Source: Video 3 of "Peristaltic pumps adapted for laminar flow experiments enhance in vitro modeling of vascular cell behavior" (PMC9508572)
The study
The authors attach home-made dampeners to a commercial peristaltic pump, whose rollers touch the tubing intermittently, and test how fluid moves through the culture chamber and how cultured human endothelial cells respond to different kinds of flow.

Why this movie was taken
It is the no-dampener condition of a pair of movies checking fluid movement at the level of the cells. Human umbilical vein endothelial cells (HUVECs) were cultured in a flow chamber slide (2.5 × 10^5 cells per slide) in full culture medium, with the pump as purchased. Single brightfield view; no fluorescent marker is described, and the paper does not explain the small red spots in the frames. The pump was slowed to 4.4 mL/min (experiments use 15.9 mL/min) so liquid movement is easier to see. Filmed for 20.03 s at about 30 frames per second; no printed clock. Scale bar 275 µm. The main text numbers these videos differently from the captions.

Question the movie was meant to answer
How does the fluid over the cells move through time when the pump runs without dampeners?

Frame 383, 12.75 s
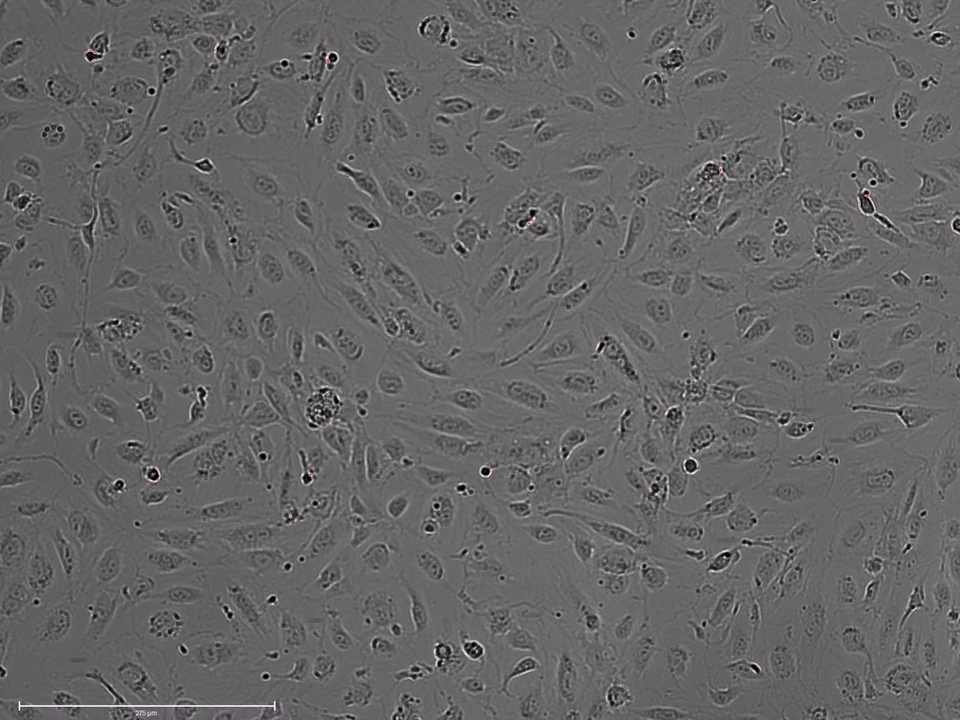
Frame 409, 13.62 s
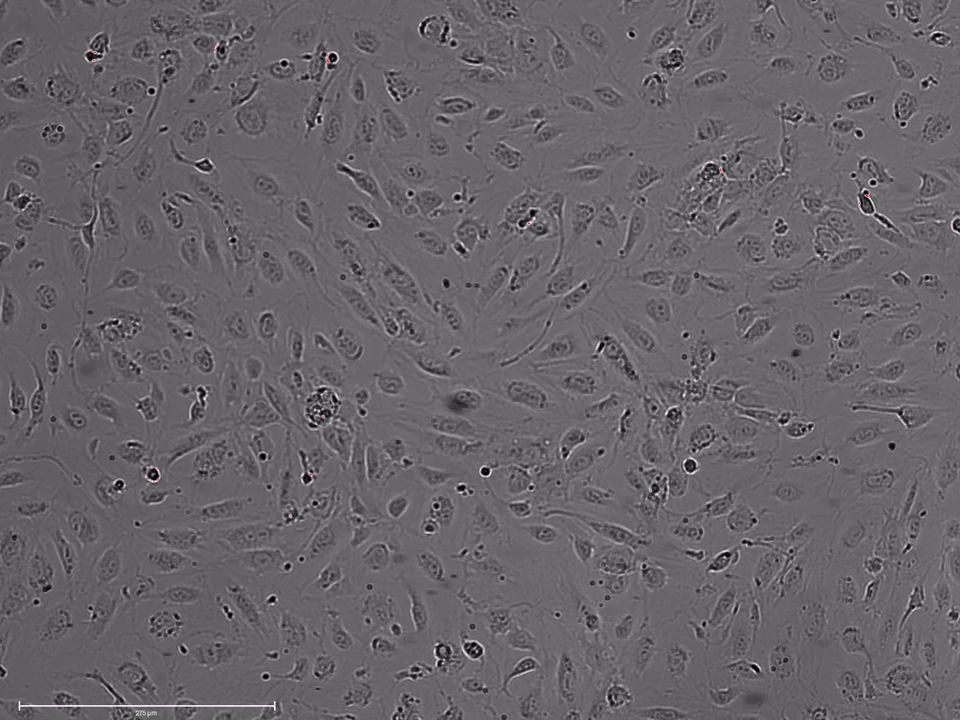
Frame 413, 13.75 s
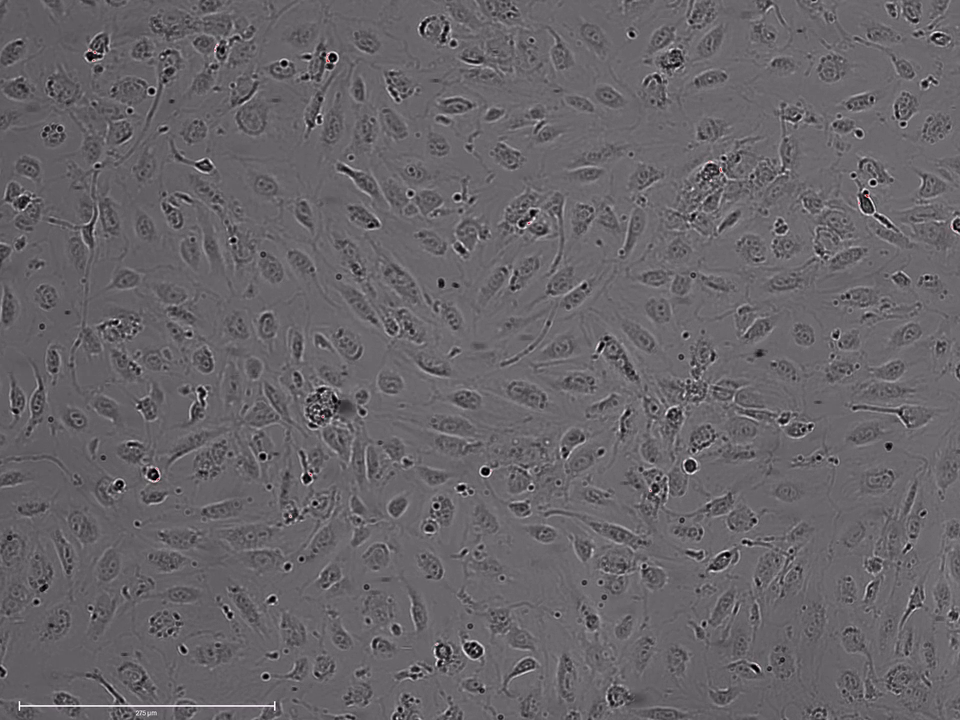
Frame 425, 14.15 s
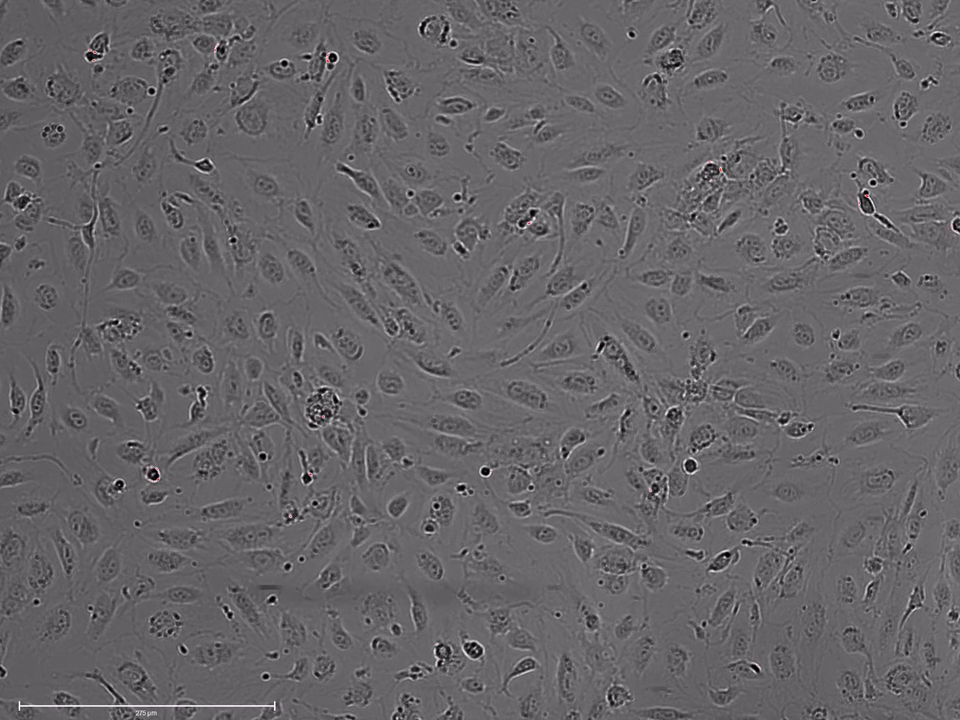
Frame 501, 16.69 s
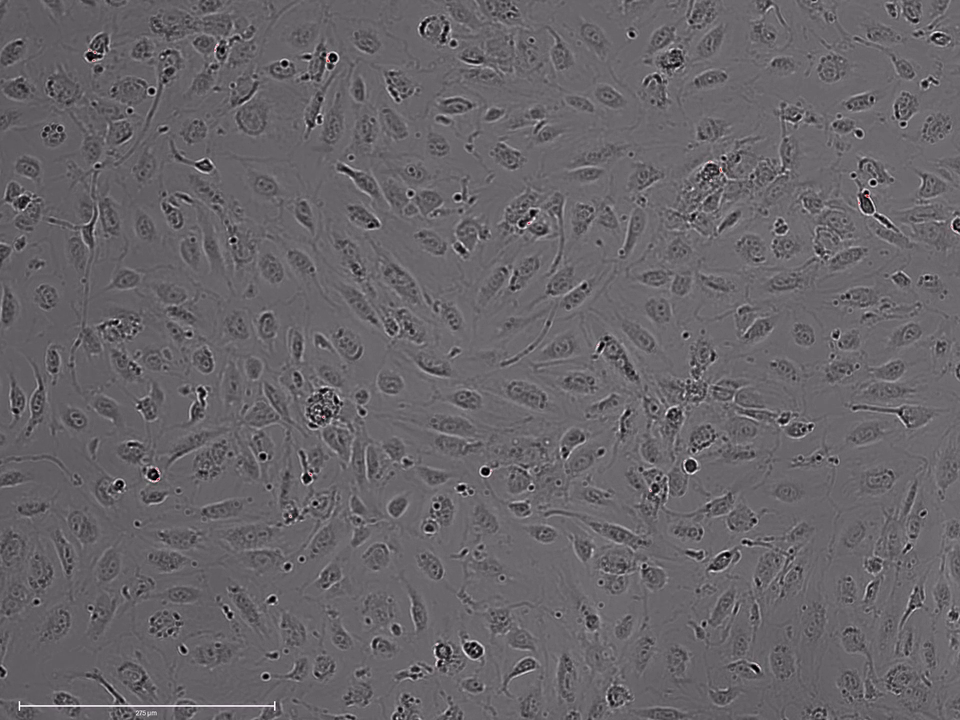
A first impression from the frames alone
Each pump interruption includes true backflow, so the endothelium meets a double reversal and not just a pause. Frames: in all five events the suspended bodies fade to a stop, travel upstream about 110-240 µm for roughly 0.06-0.2 s, stop again and restart. Particles nearest the cells go back only about 2-6 µm. Established: endothelium responds differently to pulsatile one-way flow, stopped flow and reversing flow. Inference: the tubing re-expands as a roller lets go and draws fluid back. At the cells the reversal is a few per cent of forward motion, so loss and return of drag may be the stronger stimulus. The background mentions intermittent roller contact but not backflow.

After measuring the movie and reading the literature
Undamped pump briefly pushes fluid backwards over cells
In this movie, about every four seconds, the unmodified pump not only stops but briefly drags the fluid, including the layer just above the cells, backwards before restarting; the paper's own flow-sensor graph already shows this as negative flow.

What could not be tested comes first: no pressure, roller angle or cell response accompanies this movie, so the cause of the reversal and its effect on the endothelium are untested.

What is seen is clear. In 5 of 5 interruptions of the undamped pump, about 3.8 s apart, the fluid over the cells slows, runs backwards for a moment, stops and restarts. Far, blurred bodies go back about 100-230 µm. Near the cells, 52 of 52 tracked particles reverse, by a median of 3-6 µm per event and 2-9 µm overall. The reversal lasts about 0.13-0.2 s. Attached cells move at most 0.04 px, so the chamber does not shift. The weakest evidence is in events 3 and 4, where the best single correlation lag is only -13 and -1 px; their larger far-body travel rests on secondary peaks and on the pictures.

The companion movies agree. The one other undamped flow movie opened reverses at 5 of 5 interruptions. Neither of two damped movies shows a convincing reversal, though a few faint negative-side patches there were not inspected frame by frame.

Tubing springing open as a roller lets go, and taking fluid back, is the likeliest cause. A hose-pump paper describes that sequence. Recoil elsewhere, trapped air or inertia cannot be excluded.

The finding is not new. Fig. 2B and C of the source paper plot about -5 mL/min at every undamped pulse, and the text defines a negative sign as reversed direction. Fig. S1 shows negative flow in one commercial-dampener layout and none in two others; Fig. S2 shows none. The passages read do not discuss reversal over the cells. Backflow is also a recognised nuisance of peristaltic perfusion. Only the near-cell displacement at the slowed rate is left as new.

The first reader's biological inference needs narrowing. That reversal is only a few per cent, so lost drag matters more, rests on one slowed movie and compares different particles. The sensor at the experimental speed suggests about 30%, which speaks against carrying the ratio over to the 24 h experiments. Whether the fraction truly depends on speed is open: the runs differ, and the pulse periods (3.8 against about 2.7 s) do not scale with the stated flow rates.

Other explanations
Stage or chamber shift: excluded; cells move at most 0.04 px while bodies move about 95-210 px. <0.01.
Matching error between different bodies: near tracks are continuous and same-signed in 52/52, and whole constellations shift together. <0.01 for the event as a whole; single correlation lags can be wrong (mmc1 frames 45 to 47, -291 px at 0.21, not at an interruption).
Codec or repeated frames: difference spikes near frames 301 and 601 in both main and mmc4; event 3 is near 301, the other four are not. May distort timing in event 4. About 0.01 as the cause.
Damped movies also reverse but were missed: about 0.03. Both damped correlation plots have faint or isolated negative-side patches (mmc4 near frame 358; mmc2 near unique frames 40 and 62), but no mmc4 step has a negative best lag above 0.15, and mmc2's only hit at or below +2 px is a zero lag between repeated frames 107 and 109. I did not inspect those patches frame by frame. mmc4 never shows the burst of visible bodies that stopping gives (maximum 2071 moving px against 12723 in main).
Elastic recoil or trapped air elsewhere, or inertia, rather than roller release: also gives true backflow and cannot be separated here. About 0.2 as the main driver.
Pause only: excluded by the negative displacements.

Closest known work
Nearest: PMC9508572 (source, opened): same pump and chamber; Fig. 2B, C plot negative flow. Differs: tubing sensor at the experimental rate, not particles beside the cells. Left as new is only a number: 2-9 µm back-travel near the cells at the slowed rate.
PMC8885866 (opened by keyword): hose pump; roller release creates negative pressure and outlet liquid is sucked back. Same proposed mechanism, no cells.
PMC8879040 (opened by keyword): backflow as a known problem of Braille peristaltic micropumps for perfusion culture. Different actuator.
PMC12641883 (opened by keyword): peristaltic pump as the oscillatory source for endothelial cells at about 1.1 Hz, with a syringe dampener for steady flow. The waveform passage was cut off, so its negative phase was not checked.
PMC4534047 (opened by keyword): neglects pulsation; the passages returned do not mention backflow.
PMC8619085 (seen in searches only, not opened): roller pump pulse in haemodialysis.

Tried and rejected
Whole-field difference amplitude finds the events but not their direction. A check returned nothing; rerun lighter as a check. The mmc4 slow-down amplitude gave NaN and its 9.1 s period is therefore meaningless; neither is used. Isolated or faint negative lags outside interruptions (main frames 73 and 517, both 0.03; mmc4 frame 85, 0.06; mmc1 frame 45, 0.21) are treated as matching noise. A near-wall phase lead over the core cannot be tested at 67 ms steps. Following single near particles into full forward speed was not achieved: they outrun the linker. mmc5 and mmc6 were not opened: 20 min intervals cannot show the event.

